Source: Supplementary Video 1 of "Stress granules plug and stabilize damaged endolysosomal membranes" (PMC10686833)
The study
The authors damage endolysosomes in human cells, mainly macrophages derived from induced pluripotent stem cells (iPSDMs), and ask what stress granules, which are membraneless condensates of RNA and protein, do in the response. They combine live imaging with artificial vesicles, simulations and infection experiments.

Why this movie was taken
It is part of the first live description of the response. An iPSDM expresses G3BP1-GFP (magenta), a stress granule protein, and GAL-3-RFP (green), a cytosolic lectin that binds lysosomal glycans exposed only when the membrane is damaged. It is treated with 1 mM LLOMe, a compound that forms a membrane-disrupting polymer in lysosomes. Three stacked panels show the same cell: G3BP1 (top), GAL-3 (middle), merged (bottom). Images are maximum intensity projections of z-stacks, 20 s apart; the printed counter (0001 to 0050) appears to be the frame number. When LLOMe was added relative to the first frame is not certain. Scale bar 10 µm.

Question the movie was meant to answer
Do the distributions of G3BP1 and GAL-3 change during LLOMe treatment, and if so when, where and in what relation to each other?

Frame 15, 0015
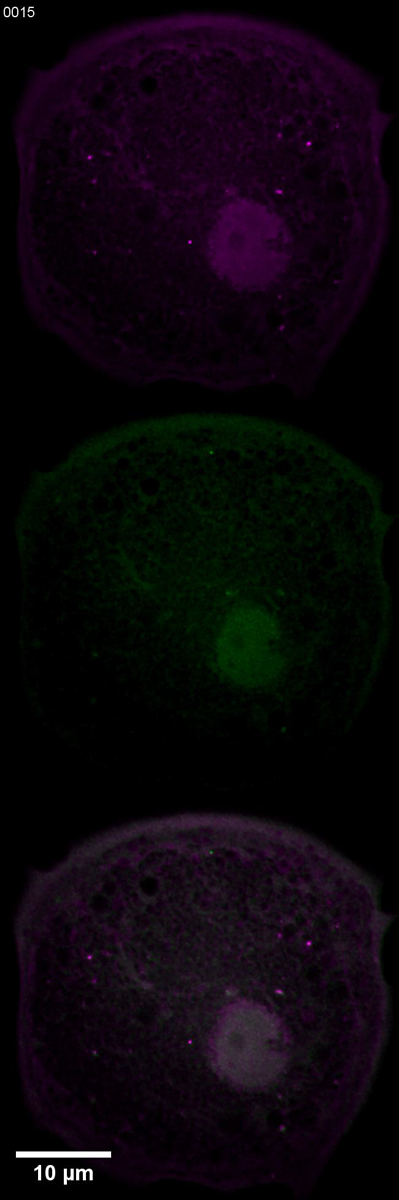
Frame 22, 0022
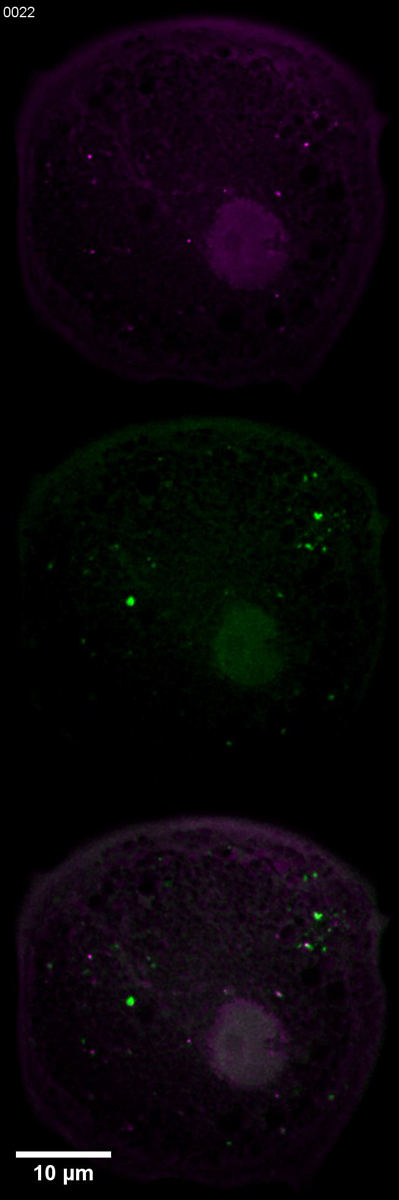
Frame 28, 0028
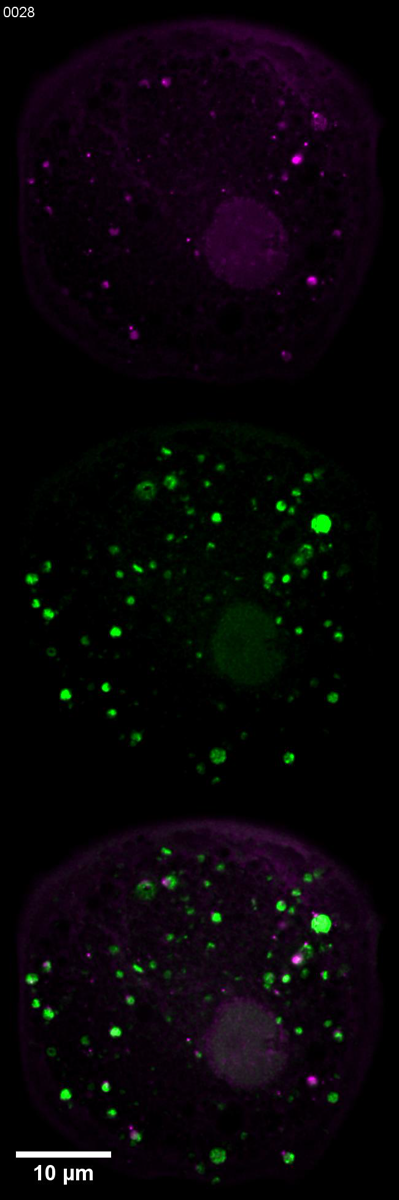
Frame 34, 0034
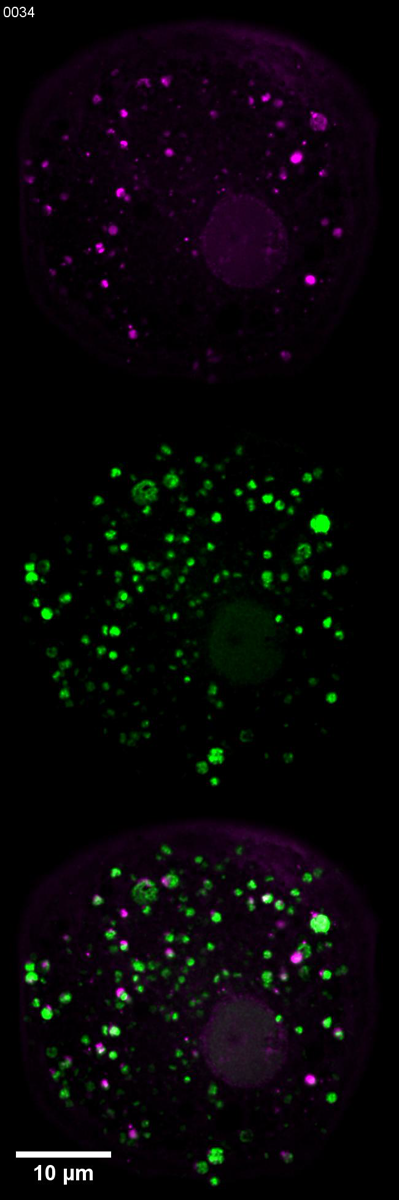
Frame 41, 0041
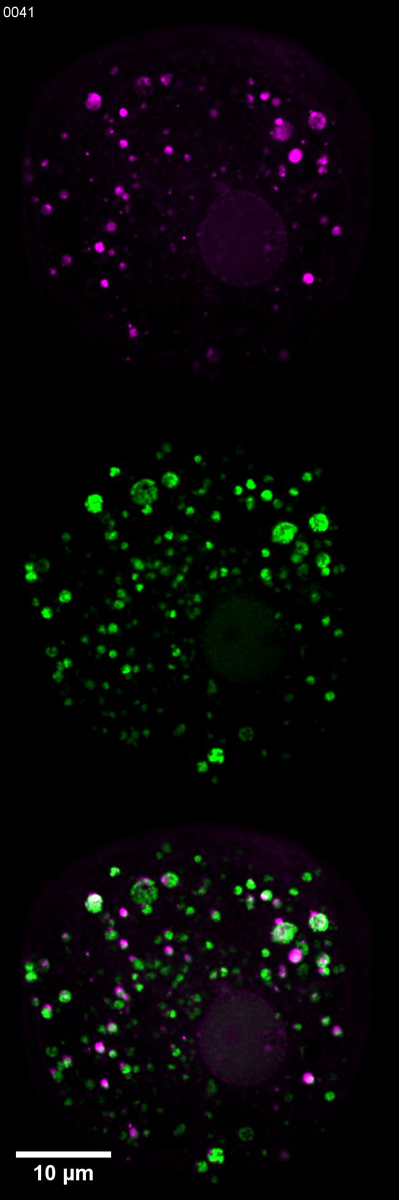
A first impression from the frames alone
The late-failing vacuole appears to carry a small G3BP1 punctum at its edge from about 0010, long before its GAL-3 breach at 0037. Seen: the faint G3BP1 site that appears at about 0009-0012 lies against a dark, lectin-free vacuole in the same place as the one that fails at 0037, and a small G3BP1 spot remains at that side after the vacuole is coated. This is a second site, separate from the larger edge condensate that grows from 0027, and it would extend the lead over GAL-3 from about 200 s to roughly 9 min. Inference: G3BP1 may mark a sub-lectin leak or pre-existing contact site, and early coverage might even delay failure. Chance apposition in a projection is the main alternative, and it is one vacuole.

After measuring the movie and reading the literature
Early G3BP1 spot beside a vacuole that later ruptures
In one vacuole of one human macrophage, a small G3BP1 spot lay at the edge about 30 frames before the damage marker coated the vacuole from roughly that side, but most similar early spots were never seen beside damage, so chance contact is not excluded.

The two tests that would prove the interpretation are missing or negative. Physical contact needs z-slices, and only projections exist. Enrichment of early spots at vacuoles that later fail was tested and was not significant: 3 of 22 damaged vacuoles had a prior spot against about 2 expected, and 2 of 6 large ones against 0.6-0.9. At vacuole edges, 4 of 20 early spots lay beside medium or large vacuoles (p=0.18) and 0 of 20 beside the largest.

The observation itself holds, for one vacuole. A G3BP1 punctum forms at frame 6-7, not 10, at the left rim of a lectin-free vacuole about 2.5 um wide, and stays until GAL-3 coats that vacuole from frame 37. It is separate from the larger condensate that begins at frame 27. GAL-3 starts in the punctum-side half and crosses in about three frames. Its first centroid is 43 degrees from the punctum and 110 from the condensate, but chance gives 43 degrees or less 24% of the time. Faint GAL-3 specks flank the punctum from about frame 26, so the lectin-free lead is nearer 19 frames than 30; they could be local damage, a tiny neighbouring lysosome or partly background.

Video 2 repeats only the order: one spot and one pair of spots precede GAL-3 vacuoles beside them, 3 of 16 starting detections. No intact vacuole outline is visible there, so earlier contact is not shown. In the main movie 2 of 12 followed spots end on a damaged rim, with a third unclear. Shared motion proves nothing, because neighbours drift alike.

Delay of failure is unsupported; the other large vacuole with an early spot failed at frame 20. A sub-lectin leak cannot be tested. Timing is also uncertain: the legend says 20 s per frame, while matching Fig. 1a by eye suggests about 10 s, so the lead is about 5 or 10 min and the spot may predate LLOMe.

The paper reports G3BP1 before GAL-3 by seconds, and its referee reply cites basal G3BP-LAMP1 association. A review places G3BPs on unstressed lysosomes; others saw granules away from damaged lysosomes. Extended Data Figs. 1 and 7 were not opened. What is left as new is one minutes-long single-vacuole case. Pre-existing contact is slightly ahead of chance apposition. Deciding test: raw z-slices with LAMP1 and a luminal pH reporter over many vacuoles, with an untreated control.

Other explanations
1. Chance apposition in projection, about 38%. For: all enrichment tests at relevant sizes are non-significant; at least 9 of 12 followed early spots in the main movie show no clear contact with damage, and 13 of 16 detections in Video 2 never do. Against: persistent rim position and breach starting on that side (24% by chance).
2. Punctum sits on a tiny neighbouring lysosome, about 14%. For: GAL-3 specks flank it from about frame 26. Against: the specks seem to follow the rim, and the punctum precedes them by about 19 frames.
3. Noise or bleed-through, under 3%. The condensate at 201 grey levels has only 13 in GAL-3.
Secondary claims, not part of the sum. Early coverage delays failure: not supported. The other large vacuole with an early spot failed early (frame 20); median onset 29-30 with a spot against 27-28 without, with 2-3 cases and coarse onsets. Sub-lectin leak: untestable without a pH or calcium reporter, and the spot may predate LLOMe.

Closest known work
PMC10686833 (opened; nearest): same cell; G3BP1 precedes GAL-3 by seconds, and condensates sit at disruption sites. Left as new: one vacuole with a minutes-long prior spot, separate from its later, larger condensate.
PMC8586448 (opened; review citing Prentzell 2021): G3BP1/2 reside on lysosomes through LAMP1/2 when stress granules are absent. Same: contact without damage. Differs: no visible condensate followed to rupture.
PMC11649789 (opened in passages): calcium leakage drives stress granules; these authors report granules at a distance from damaged lysosomes, which favours the chance rival.
PMC6890474 (abstract only): annexin A11 tethers RNA granules to lysosomes for transport.
PMC10481663 (abstract only): TECPR1 recruited upstream of galectin.

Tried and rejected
Co-motion as proof of attachment: neighbours drift alike. Edge enrichment against all dark holes (15 of 20 against 33%, p=0.0001): rejected because dark halos around bright spots may be scored as holes; stricter size cuts gave 4 of 20 (p=0.18) and 0 of 20. Enrichment at later-damaged vacuoles: not significant. Delayed failure: unsupported. Bleed-through: rejected. Video 2 fates: a check gave no output; redone in a check, where the track drops out at frame 3 and the automatic GAL-3 threshold misses the vacuole beside the pair, seen by eye in a check. Not run: breach-side test in Video 2, z-slice test (no z-stacks), untreated control.

